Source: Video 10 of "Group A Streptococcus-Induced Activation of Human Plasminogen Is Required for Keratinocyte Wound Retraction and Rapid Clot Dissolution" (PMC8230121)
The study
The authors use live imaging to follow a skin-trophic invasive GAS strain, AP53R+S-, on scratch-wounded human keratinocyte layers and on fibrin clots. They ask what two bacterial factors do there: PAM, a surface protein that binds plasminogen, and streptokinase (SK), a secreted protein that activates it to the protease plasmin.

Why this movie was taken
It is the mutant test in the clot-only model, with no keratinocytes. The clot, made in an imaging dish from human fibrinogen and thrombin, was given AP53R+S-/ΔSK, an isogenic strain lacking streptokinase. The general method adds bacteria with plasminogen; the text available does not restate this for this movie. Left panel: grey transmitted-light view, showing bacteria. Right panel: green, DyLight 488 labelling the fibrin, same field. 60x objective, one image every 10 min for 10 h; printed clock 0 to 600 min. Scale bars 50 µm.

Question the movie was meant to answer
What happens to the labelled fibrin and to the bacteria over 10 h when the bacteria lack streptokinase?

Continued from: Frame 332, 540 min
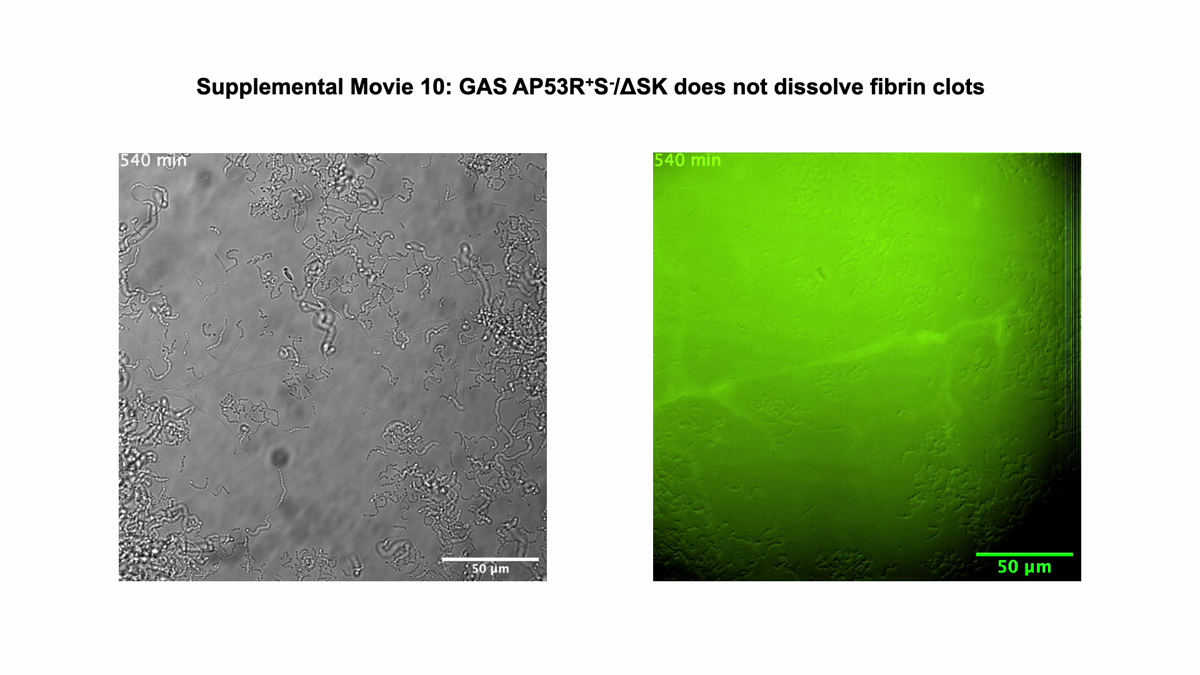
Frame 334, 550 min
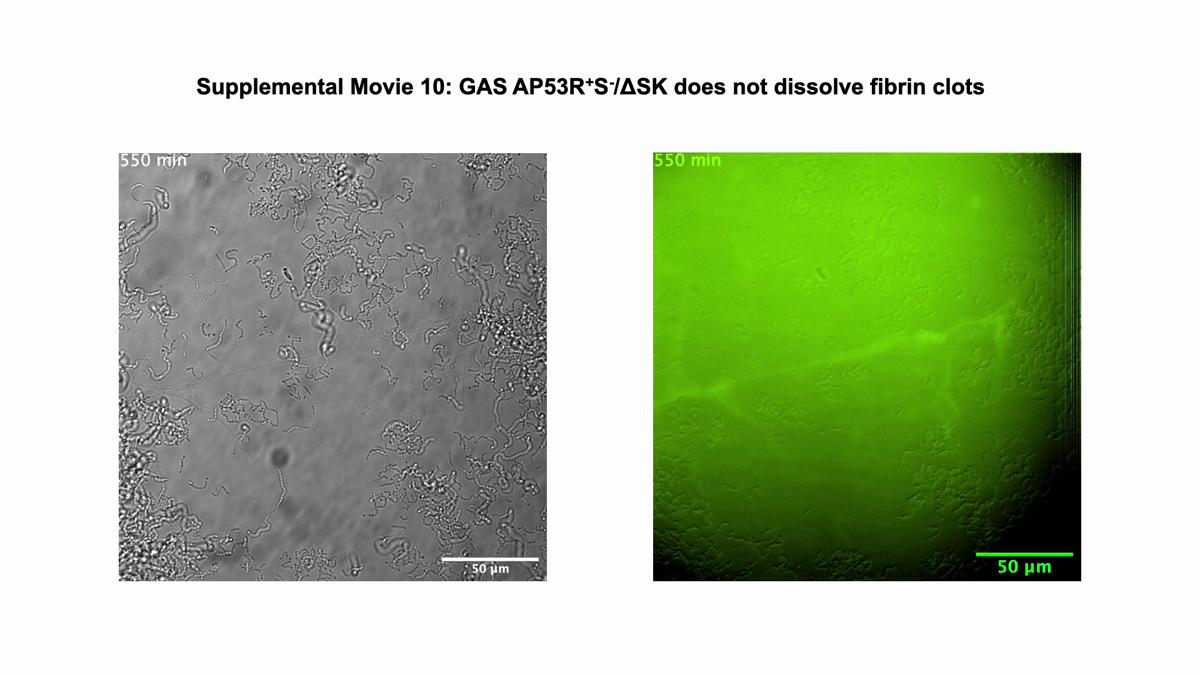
The fibrin mesh remains unlysed at 550 min and the system is close to steady over this interval. The ridge, its descending branch and the fork at its left end are continuous, and labelled fibrin still fills the spaces between the crowded silhouettes at lower right. The microcolony below the ridge, which has sat on the clot for hours, has neither cleared the fibrin beneath it nor visibly expanded. That fits captured plasminogen remaining inactive, although this movie cannot show how much plasminogen the bacteria hold.

Even the loosely held GAS mostly stay put this time. The folded chain hanging toward the ridge, the one at the upper left edge and the thin chain caught against the lower-left aggregate all persist; the last has now kept its place for about 40 min and is probably anchored or entangled. Smaller shifts in thick chains at the left edge and lower right look like flexing, not growth.

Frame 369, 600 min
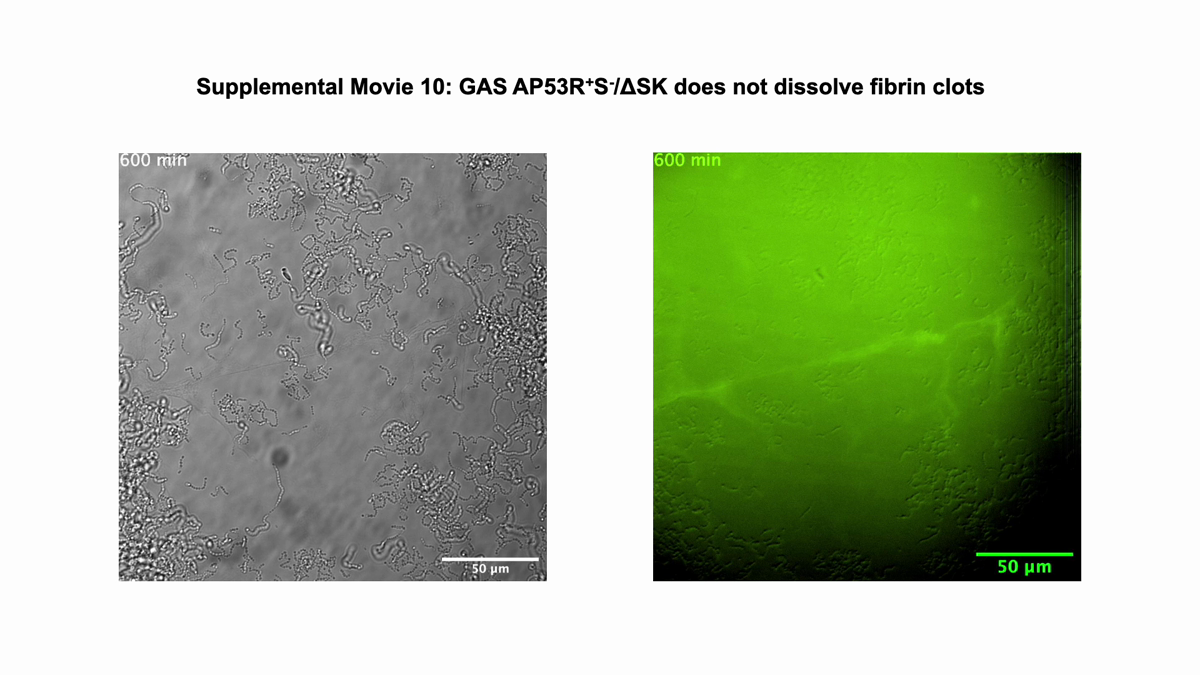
The fibrin mesh ends the 10 h unlysed. The ridge, its fork and its descending branch are continuous, and labelled fibrin still lies between the crowded silhouettes at lower right and around the microcolony below the ridge. That microcolony shows no clear further expansion, and most settled GAS stay in place. Loosely held chains still flex: the thick chain near the right edge swings into a diagonal, and thick chains at lower right gather into a denser clump, probably by folding or capture. The thin chain at the lower-left aggregate persists, supporting anchorage or entanglement.

Over the movie, GAS multiplied and stayed in contact with fibrin without detectable fibrinolysis, and the ridge lost no contrast. In the paper's matching movie the streptokinase-producing parent with plasminogen removed a denser clot across the whole field by about 140 min, with no more bacteria than were present here from about 310 min on. The simplest explanation is that PAM can hold plasminogen, but without streptokinase little becomes plasmin. This movie alone cannot prove that: it does not show bound plasminogen, and the two clots were not identical. Loss in the dim corners, or beneath the thickest bacteria, could also escape detection.

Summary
Thrombin-made fibrin forms a mesh that plasmin can cut. GAS normally supplies plasmin by holding plasminogen on PAM and activating it with secreted streptokinase; this mutant lacks the activator. The fibrin's apparent gain in the first 10 min is probably an illumination change. Later the whole view dims until about 200 min, brightens to about 500 min and dims again, by nearly equal amounts in bright and dim regions, so this is a background effect. The ridge, its fork and its descending branch persist to 600 min without losing contrast, while the sample drifts sideways by about 13 µm.

The GAS start as sparse chains. Early increase comes from settling and from growth of settled chains: one chain that lands below the ridge by 20 min grows from about 5 to 13 µm by 130 min and 23 µm by 200 min, roughly one doubling per 85 min, then folds into a microcolony. From 200 to 400 min bacterial cover rises about fivefold, a similar doubling time, so division can explain most of the rise, although loose chains also drift in and a large aggregate builds at lower left (310 min). From about 450 min the settled GAS change little while looser chains still flex. Their fine silhouettes multiply but never merge into a cleared area.

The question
Without streptokinase, the labelled fibrin stays intact for 10 h while the bacteria multiply, settle and aggregate. The movie answers this descriptive question clearly for the well-lit fibrin: compare the ridge at 170, 310, 460 and 600 min, and the labelled fibrin between crowded silhouettes at lower right at 460 and 600 min. The 0 min frame is a poor brightness baseline. The dim corners, and part of a fine strand at lower left that is masked by bacteria from about 400 min, cannot be judged.

The paper's other clot movies sharpen the answer. The parent strain with plasminogen keeps most of its fibrin contrast to 100 min, then loses it across the whole field by about 140 min; the parent without plasminogen keeps its main strands for 10 h. Parent lysis shows no pits around single bacteria, so persistence of the ridge is the main evidence here. Cover in this movie passes the parent's level at lysis by about 310 min, so too few bacteria is not a sufficient explanation. Streptokinase loss is the simplest cause, but this movie shows neither plasminogen supply nor PAM binding, and the clots differ in density.

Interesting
Three chains present from the start, at upper left, above the ridge and below its right part, keep their lengths for about 300 min or more, two of them for 500 min, while a chain that settled later grew. They may be dead, or embedded in the fibrin and growth-arrested: in later work, GAS enmeshed in fibrin, including a streptokinase mutant, stayed viable for hours without dividing [PMC11792473]. I am confident of the contrast, not of its cause. A viability stain, focal stacks, and plasmin added late to free the cells would test it. A short, dark, unbeaded object above the ridge also never grows and may be debris.

Settled growth slows after about 440 min and nearly stops by 480 min, even in a thin microcolony where each cell is visible. This could reflect nutrient or acid limits. Fresh medium and a pH reporter would test it.

Settled thin chains move only with the drifting sample, while thick chains tangle reversibly, so fibrin may hold GAS more firmly than GAS hold one another. I am moderately sure of the two behaviours, less of the cause. Controlled flow over fibrin and bare glass, with PAM-deficient bacteria, would test it.

